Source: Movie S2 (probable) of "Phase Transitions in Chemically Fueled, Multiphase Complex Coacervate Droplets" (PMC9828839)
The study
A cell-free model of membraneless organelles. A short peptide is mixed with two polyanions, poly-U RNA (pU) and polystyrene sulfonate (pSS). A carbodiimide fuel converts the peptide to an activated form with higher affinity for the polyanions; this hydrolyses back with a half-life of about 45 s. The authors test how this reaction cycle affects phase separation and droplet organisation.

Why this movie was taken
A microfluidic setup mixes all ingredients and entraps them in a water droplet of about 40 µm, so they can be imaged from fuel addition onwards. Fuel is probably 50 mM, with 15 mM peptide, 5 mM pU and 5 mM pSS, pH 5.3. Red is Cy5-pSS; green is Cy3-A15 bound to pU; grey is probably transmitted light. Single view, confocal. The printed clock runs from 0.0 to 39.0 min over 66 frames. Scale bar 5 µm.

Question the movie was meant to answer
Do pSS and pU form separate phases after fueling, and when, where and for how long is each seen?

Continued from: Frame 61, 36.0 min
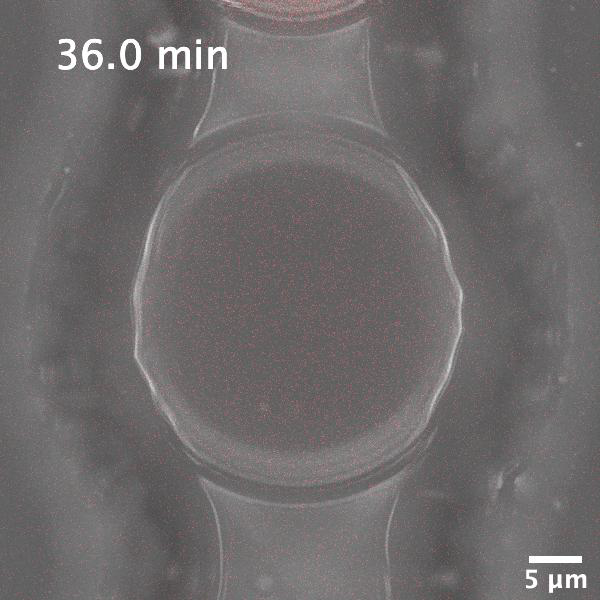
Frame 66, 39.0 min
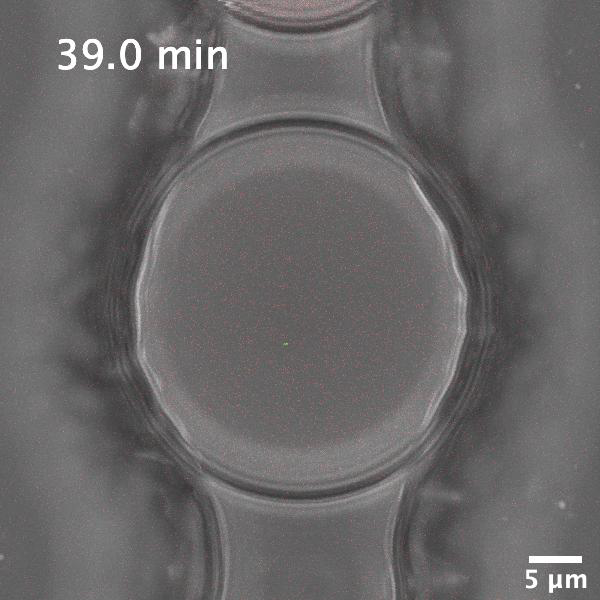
The water droplet has now settled into a mostly dissolved state, with no large pSS or pU phase re-forming. Five minutes or more without a visible coacervate spans many half-lives of activated peptide, so fuel is probably spent and unactivated peptide binds too weakly to condense much polymer. At 39.0 min the focus shifts and no hidden coacervate appears, which makes dissolution likelier than drift out of view, though two depths do not sample the whole volume. Diffuse Cy5-pSS is weak and grainy, well below its level at the start, so the return of pSS to solution is inferred rather than seen; detection changes and bleaching could hide it. Its further dimming in the last frame comes with the refocus and lower background noise, so it is not a biological change.

A few remnants persist: a faint body of about 1 µm near the lower edge at 36.6 min, and single submicron Cy3-A15 specks in changing places until the end. They are probably drifting particles containing pU or just aggregated probe, too small to count as a phase.

Overall, pSS and pU condensed within two minutes, stayed visibly demixed until about 17 min, and lost their last sizeable coacervate by about 32 min.

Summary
Carbodiimide fuel activates the peptide, which then binds the polyanions strongly enough to condense them. Hydrolysis reverses activation, so coacervates need continuing turnover, at least while unactivated peptide binds too weakly to hold them. The polyanions looked dissolved at 0.0 min. Submicron coacervates, most carrying Cy5-pSS, appeared by 0.6 min; by 1.2 min pU had joined and gave the stronger signal, and by 1.8 min several coacervates had pSS-rich centres inside pU-rich rims. Coarsening, probably mainly by fusion of liquid coacervates, left one dominant coacervate of 5.6 to 5.8 µm from 5.4 min. Its two phases rearranged into a pSS-rich domain beside a pU crescent. Cy3-A15 dropped abruptly in all coacervates at 7.8 min, probably a detection change, then faded steadily from about 9 min until almost nothing remained by 17.4 to 18 min, while pSS stayed condensed. The dominant coacervate shrank from about 4 to 2.4 µm between 26.4 and 30.6 min and was gone by 31.8 min, probably dissolved as activated peptide ran out. At 39.0 min only tiny Cy3-A15 specks remained and no large phase had re-formed.

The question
Yes: pSS and pU form separate phases within shared coacervates, but the movie answers only partly, because their end times are uncertain. Condensed pSS is seen from about 0.6 min to 30.6 min, with a faint patch at 31.2 min, and pU from about 1.2 min (a few Cy3 specks at 0.6). Demixing begins by 1.8 min, is visible at 3.6 min, is clearest at 8.4 to 10.8 min, and last seen as a faint crescent at 16.8 min, so about 15 min. A stage in which only pSS is detected follows (about 18 to 25.8 min), but Cy3 returns at 26.4 min together with a jump in sensitivity, and mixed signal at 30.6 min shows that pU, or its probe, was not wholly lost. Focus shifts, changing sensitivity and a single optical section limit the timing.

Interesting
1. pSS starts as a core inside pU (1.8 to 3.6 min) but reaches, or nearly reaches, the coacervate surface by 10.8 min. Falling activated peptide may change interfacial tensions, giving partial wetting; less pU to cover the core is another possibility. Moderately sure. Test: z-stacks with refuelling at that stage, and varied pU:pSS ratios.

2. Cy3-A15 fades out, then is seen again intermingled with Cy5 in the shrinking remnant (26.4 to 31.2 min), where it roughly doubles as Cy5 falls. Its return at 26.4 min coincides with a sensitivity change, but the later rise does not, so trapped pU probably concentrates; the phases may also remix as peptide affinity falls. Another recording from the study shows a pU shell tearing off its pSS core, and later both labels throughout the remainder. Low to moderate confidence. Test: directly labelled pU, fixed settings, swapped dyes and FRAP.

3. The long-parked coacervates start to move at 18.0 min, just as Cy3 vanishes. The dominant one moves about 12 µm toward the upper end between 21.6 and 24.0 min, reaches that end at 28.2 min, then travels about 32 µm the other way by 30.6 min, while shrinking. Flow in the water droplet is likeliest, since small coacervates shared the first movement; propulsion by uneven release is a guess. Low confidence. Test: inert tracer beads, and unfuelled droplets with stable coacervates.

